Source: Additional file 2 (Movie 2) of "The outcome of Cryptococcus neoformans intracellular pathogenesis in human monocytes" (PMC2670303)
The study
Cryptococcus neoformans is an encapsulated yeast that can live inside phagocytes. Most work on this has used mouse cells; the authors film the yeast with human peripheral blood monocytes to ask how the two behave together in human cells.

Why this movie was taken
It is part of the live imaging of infected monocytes. Monocytes from a healthy donor were left to adhere for 6 days on polylysine-coated coverslip dishes, then given opsonised yeast (10 yeast per monocyte; antibody to the capsule, or serum). After 30 min at 4°C and 60 min at 37°C for uptake, the dish was washed and filmed at 37°C on an inverted microscope. Single greyscale transmitted-light view, no fluorescent marker; the yeast are the small round bodies. Images were taken every 4 min, but it is not stated whether every image is in the movie. No clock or scale bar is printed; the yeast strain and opsonin for this movie are not stated.

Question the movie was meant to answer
What happens to the yeast and to the monocytes, including neighbouring ones, after the yeast have been taken up?

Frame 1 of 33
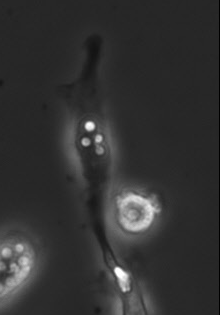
Human monocytes, matured by six days of adherence, have engulfed opsonised *Cryptococcus neoformans*. Antibody or complement on the capsule lets Fc or complement receptors grip a yeast that otherwise resists uptake, and actin then drives membrane around it. The resulting phagosome normally fuses with lysosomes and acidifies to kill its cargo. From other work, *Cryptococcus* tolerates this compartment and can bud inside it, lyse the host, leave while the host survives, or pass into a neighbouring phagocyte. The film asks which of these fates follows uptake here.

At the start, infection is established but uneven. The central monocyte is spread and polarised, with a long thin process at each end, and holds four round yeast in its thick cell body, probably near the nucleus. Their smooth outlines and the host's intact, stretched shape suggest neither is overtly damaged, though phase contrast cannot prove the yeast are alive or show the phagosome membranes clearly. A second monocyte, at the edge of the field, is packed with yeast. Beside the central cell, a rounded, poorly spread cell with a ruffled or blebbing margin encloses one round body, possibly a yeast; rounding could mean weak adhesion, stress or active uptake. Another elongated cell meets the central monocyte's narrow tail next to highly refractile material of uncertain identity, so contact between neighbours is possible.

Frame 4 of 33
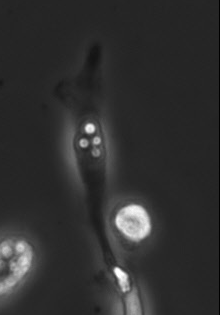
The host cells are moving more than their cargo: over at least 12 minutes, the infected central monocyte keeps remodelling its edge while its four yeast stay clustered in the cell body. Its long front process draws back a little, and a thin side lamella spreads and changes shape beside it, probably through local actin assembly and shifting adhesions. Uptake has therefore not paralysed this host. None of the four yeast visibly buds or leaves, which is unsurprising because cryptococcal budding typically takes hours.

The rounded neighbour is alive and motile. Its ruffle shifts from one side to another and then withdraws, leaving a smoother cell slightly closer to the central monocyte's tail. This fits cortical actomyosin activity in a weakly attached cell, though its type is uncertain. The body inside it, which I called a possible yeast, loses its clear outline, so it may instead be the nucleus or have moved out of focus; no expulsion is seen.

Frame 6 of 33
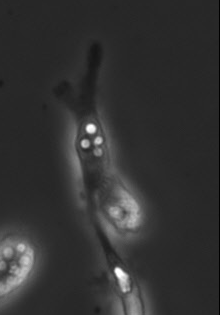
The rounded neighbour has polarised toward the infected monocyte and made close contact with it. Within at least 8 minutes, a thin lamella first appears in the gap, its cell of origin unclear. The neighbour then loses its round, strongly refractile form and flattens into a teardrop with its thin end against the host's body. Actin-driven protrusion and new adhesions probably power this spreading. The cue could be a chemoattractant, a surface signal or chance touch, and overlap in this view cannot show whether the membranes have joined.

As the neighbour thins, the round body reappears inside it, so its earlier disappearance was probably optical; it could still be a yeast, but no transfer is visible. The central monocyte's four yeast keep their grouping and show no buds. The host's broad front lamella narrows into two distinct processes, probably as membrane between stable adhesions retracts, so the host remains motile while being contacted.

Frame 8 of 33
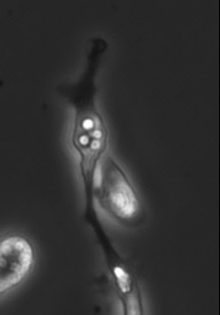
The infected monocyte and its neighbour remain separate cells, linked only over part of their sides. Over at least 8 minutes, the host draws in its body behind the yeast, leaving a compact, bulging yeast-filled region above a narrow tail. A gap opens between the two cells, while a small bridge, probably an adhesion or protrusion, still spans it lower down. This makes broad membrane fusion unlikely. The neighbour keeps its pointed end directed along the host, and its round body becomes indistinct again as the cell thickens, so no yeast transfer can be claimed.

Actomyosin contraction probably narrows the host's rear. A thin ruffle appears beside its tail and is gone by the next image, the front side process shortens, and the long process's tip curls into a small ruffle. The four yeast shift slightly forward with the cell body and sit closer together, as expected for cargo carried and squeezed by its host. None visibly buds or escapes.

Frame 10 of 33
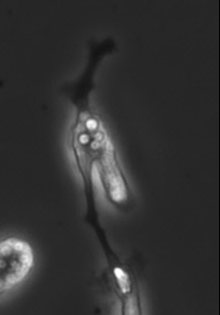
The neighbour has pushed its leading end onto the yeast-filled part of the infected monocyte, and the two cells now look joined there. Over at least 8 minutes, the small lower bridge disappears while the pointed front keeps its hold beside the yeast. The neighbour then stretches from a teardrop into a slender column, with granular cytoplasm reaching the host and a thicker rear trailing behind. Front adhesion and protrusion, with actomyosin squeezing the rear, would explain this.

No clear border separates the cells at the junction, so fusion, which I called unlikely, is possible again. Crawling over or under the host, or tight contact, would look similar. The open gap below shows that any joining is local.

The host's narrowed rear widens again beneath the yeast. All four remain clustered and unbudded; the two nearest the neighbour look fainter, perhaps from overlap or focus, and none crosses. The neighbour's supposed yeast no longer has a distinct outline, which favours a nucleus or thick cytoplasm.

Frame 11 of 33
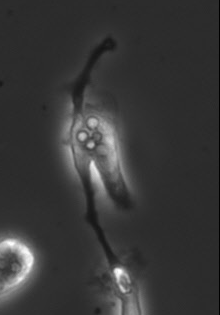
The neighbour is hauling its cell body up alongside the infected monocyte's yeast. In at least 4 minutes, its thick, granular cytoplasm shifts forward from the rear to lie beside the cluster, leaving the rear as a thin tail. Rear actomyosin contraction, pulling against adhesions at the front, would move the body this way. A faint, broad lamella now fans out ahead of the yeast on the neighbour's side, so the neighbour is probably crawling along, over or under its host, although the host could have made this sheet. The open cleft still separates the two tails, and local fusion remains unproven.

All four yeast keep their places, round and unbudded. The one closest to the neighbour darkens, more likely from overlap or focus than from damage. A pale round body appears just behind the cluster on the neighbour's side; it may be the neighbour's nucleus or the body seen in it earlier, so it is not evidence of transfer. The host's long process slims and its tip ruffle shrinks, consistent with local retraction.

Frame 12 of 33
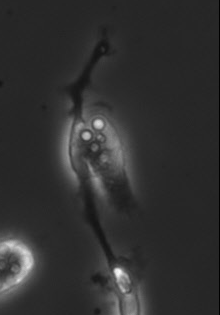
The yeast cluster is starting to shift from the infected monocyte's far side toward the neighbour. In at least 4 minutes all four move that way by about half a yeast diameter, while the host's far edge stays in place, so cargo is moving relative to its host. Meanwhile the cells come into wider contact. The cleft between their tails narrows to a faint streak, and the neighbour's rear spreads into a broader, thinner, granular sheet. Its front lamella is reduced to a thin arc ahead of the yeast, as expected if the leading membrane is ruffling or drawing back. Flattening and fresh adhesion could narrow the cleft as readily as fusion would, and no membrane is seen to break.

One continuous edge now runs around the front yeast and down the neighbour's far side, with a notch separating it from the base of the host's long process. That yeast may therefore lie beneath or within the neighbour. A handover may have begun, but overlap prevents me from calling it.

The four yeast keep nearly the same spacing. Two look brighter and two fainter, probably because they sit at different heights. The faint one nearest the neighbour looks two-lobed inside an unchanged outline, so it is not convincingly budding.

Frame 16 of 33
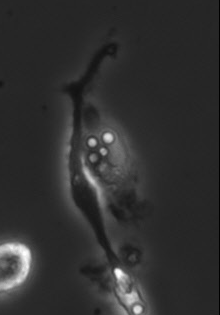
The infected monocyte has probably handed all four yeast to its neighbour. Over at least 16 minutes, most of the movement comes in the first two intervals. The cluster slides back by about one yeast diameter and further off the host's far side, as the host's yeast-filled bulge collapses into a thin, straight strand that widens again in its tail. The cleft reopens and deepens toward the cluster. The yeast now lie together in the neighbour's thick, granular body, beside a pale round region that may be its nucleus or the body seen in it earlier. Both cells keep their outlines and the host keeps remodelling, which argues against host lysis or lasting whole-cell fusion.

Actomyosin contraction probably pulled the host away while the neighbour held the cargo. In earlier films of human macrophages, transfer began with local membrane fusion and finished within ten minutes (PMC1976318); others describe expulsion followed by immediate uptake (PMC9302974). Either would fit, because overlap hides the membrane, and some contact persists near the cluster.

The yeast stay round and show no convincing bud. In the elongated cell beyond the host's tail, a round, probable yeast comes into view, while ruffles grow where the two cells meet, so further contact continues there.

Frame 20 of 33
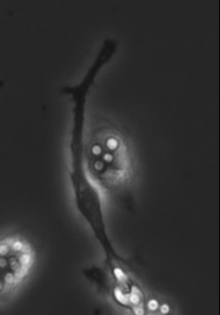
The neighbour now carries all four yeast as its own cargo, which strengthens the case for transfer. Over at least 16 minutes it pulls in its front lamella and most of its dark rear ruffle, and its granular cytoplasm gathers into a compact oval around the yeast, fastest in the first interval. The cluster keeps its arrangement and slides back with this body along the former host's strand, as expected if the yeast sit in the neighbour's phagosomes. Cortical contraction and weaker adhesion probably drive the rounding, which alone is no sign of death.

The former host stays stretched and intact, with no yeast visible. Short spikes come and go along its edge, and the swelling in its tail flattens slightly, so losing its cargo has not lysed it. A side contact with the recipient may persist.

The ruffles at its tail mostly withdraw as more round, probable yeast appear in and beside the cell there. The monocyte at the field edge also reveals several yeast, probably by flattening or shifting, not by fungal growth. No budding is evident.

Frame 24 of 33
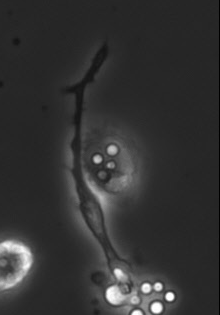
The recipient keeps all four yeast and stays active, so the handover now looks stable. Over at least 16 minutes it pushes out dark ruffles at both ends in the first interval, withdraws them, then flattens into a fainter, broader body. The rounding at frame 20 was therefore reversible. The cluster keeps its spacing and turns slightly as it moves with this cell down the former host's strand, with no bud or escape.

The former host survives without visible cargo. Its front process thins to a point, while a pale oval, probably its nucleus, becomes clear in its tail swelling. Its tail end spreads around the refractile material, suggesting renewed adhesion or probing, but no uptake is seen.

Beside that tail, more full-sized yeast enter the field together within a thin, pale sheet, as if carried by a spreading phagocyte; growth would not produce them this fast. The elongated cell there rounds up. Its cytoplasm gathers from a crescent into a large bright disc that hides the yeast seen inside it until frame 22, as thick cytoplasm would. Whether the sheet belongs to this cell or another is unclear. The edge monocyte's yeast are mostly lost from view, probably through thickening or movement, since none is seen being expelled.

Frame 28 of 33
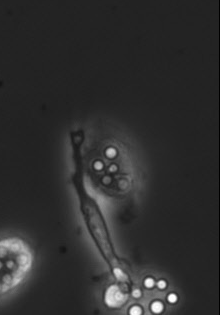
The former host is pulling its front in and shifting its mass toward its tail, as if reversing polarity. Over at least 16 minutes, its long forked process shortens, slowly at first and then faster, ending as a blunt tip with a small loop of membrane. Meanwhile the tail fills with granular cytoplasm down to the refractile material. Loss of front adhesions, with actomyosin contraction against a tail that still holds, would explain this. The cell has thus survived losing its yeast and remains motile.

The recipient keeps the four yeast without budding or escape. A fifth round body emerges in its pale region, mostly in the last interval, too fast for fungal growth. It is about as large as the four yeast and may be the body suspected in this cell at the start, so the recipient may have held a yeast of its own; a vacuole or part of its nucleus is possible.

The edge monocyte's yeast reappear, so their earlier loss was from view, not expulsion. In the bright rounded cell by the tail, a round body reappears as rings, probably the yeast that its thick cytoplasm had hidden.

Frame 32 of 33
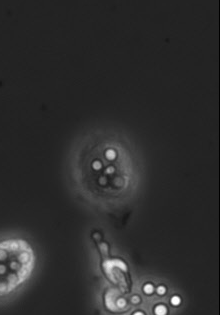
The former host has now pulled clear of the recipient, while all four yeast stay behind in the recipient. This is the strongest evidence yet for a completed transfer between two surviving cells. Over at least 16 minutes, the host's front withdraws past the yeast, mostly in the first two intervals and then more slowly, so that a clear gap is open by the third and only a short, beaded process remains. Its granular cytoplasm thickens into a compact body, as expected if front adhesions release and actomyosin contracts toward the anchored tail.

The recipient becomes more evenly rounded in outline, with a thin margin now on the side the host vacated. Its four yeast and the fifth round body persist without clear budding or escape; the fifth remains unidentified.

At the tail contact, the former host's thick cytoplasm ends as a bright crescent around a tongue of material, perhaps wrapping a neighbour's protrusion, though overlap could look the same. The rounded cell below thins to a crescent beside its own, now distinct, probable yeast. Whether a second exchange is starting cannot be told.

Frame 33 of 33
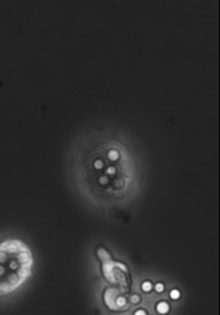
The former host is still rounding up toward its tail, and the gap between it and the recipient widens. In at least 4 minutes, its beaded process shortens and the two beads are replaced by one blunt, thicker lobe, as expected if cortical tension draws the remaining thin membrane and cytoplasm into the body. The bright crescent narrows and dims, probably as cytoplasm redistributes or flattens, while the tongue of material it surrounds stays put, so neither engulfment nor a second exchange is completed.

The recipient keeps all four yeast and the fifth body. Small brightness changes among them suggest shifts in height. A faint, smaller round body beside the fifth becomes clearer where a pale patch already lay; a vacuole or an object coming into focus is likelier than a new bud.

The movie thus ends with probable transfer of four yeast between two surviving cells, without clear budding or host lysis. The membrane route, and whether the yeast are alive, remain unresolved.

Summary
Monocytes engulf opsonised *Cryptococcus* into phagosomes while actin and adhesions keep remodelling their shape. Times count 4 min per frame and are minimums. At the start, a stretched monocyte holds four yeast beside a rounded neighbour. By about 20 min (frame 6) the neighbour has flattened, polarised and touched this host, and at 36–44 min (frames 10–12) it spreads over or against the yeast-filled region. At 40–52 min (frames 11–14) the cluster moves off the host's far side by about one yeast diameter, and the host's bulge collapses into a thin strand. By 60 min (frame 16) the four yeast lie together in the neighbour's cytoplasm, so they were probably transferred. The recipient rounds up, ruffles and flattens again with its cargo (76–92 min). The former host then withdraws its front toward its tail, clearing the recipient by 120 min (frame 31) and rounding up further by 128 min. Both cells keep intact outlines. Near that tail, an elongated cell with a yeast comes into view and rounds up, and several more yeast arrive in a thin sheet by 84 min (frame 22). No clear budding, lysis or escape into the medium appears.

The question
The movie answers partly. In the central pair, engulfed yeast did not stay with their first host: four probably passed into a neighbour that approached and contacted it, and both cells survived and kept moving to the end. Frames 1 and 8 show the yeast in the first host, frames 10–16 the contact and handover, and frames 24–33 the recipient keeping them as the donor leaves. The late separation is the strongest evidence. Overlap hides the membranes, so local fusion (PMC1976318) and expulsion with immediate re-uptake (PMC9302974) both remain possible. One event over at least two hours cannot give a frequency, yeast viability or later fates such as replication; in earlier work transfer was rare, four events among 177 infected human macrophages (PMC1976318). The recipient may also have held a yeast of its own from the start.

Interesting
First, the four yeast changed cells as a group: from frame 11 to 24 they travelled about three yeast diameters while their mean spacing changed by only about a tenth. They may share a phagosome or a cytoskeletal tether, or have moved with a piece of host cytoplasm. I am fairly sure of the grouping, but not of its cause. Labelling membrane, cytosol and LAMP-1 differently in donor and recipient would separate these routes.

Second, the neighbour polarised toward the infected host before the handover (frames 4–8). Infected cells may attract phagocytes, and uninfected mouse macrophages have been seen approaching infected ones before transfer (PMC1988836), but one encounter could be chance, so my confidence is low. Tracking approaches to infected, bead-loaded and empty monocytes, with chemokine receptors blocked, would test this.

Third, the donor drew in its front and gathered at its tail after losing the yeast (frames 24–33). A donor also moved away after transfer in earlier human work (PMC1976318). Unloading may free it to repolarise, or the tail contact may hold it. I am sure of the retraction, not of the link. Actin and adhesion reporters, comparing donors with monocytes that keep their yeast, would help.

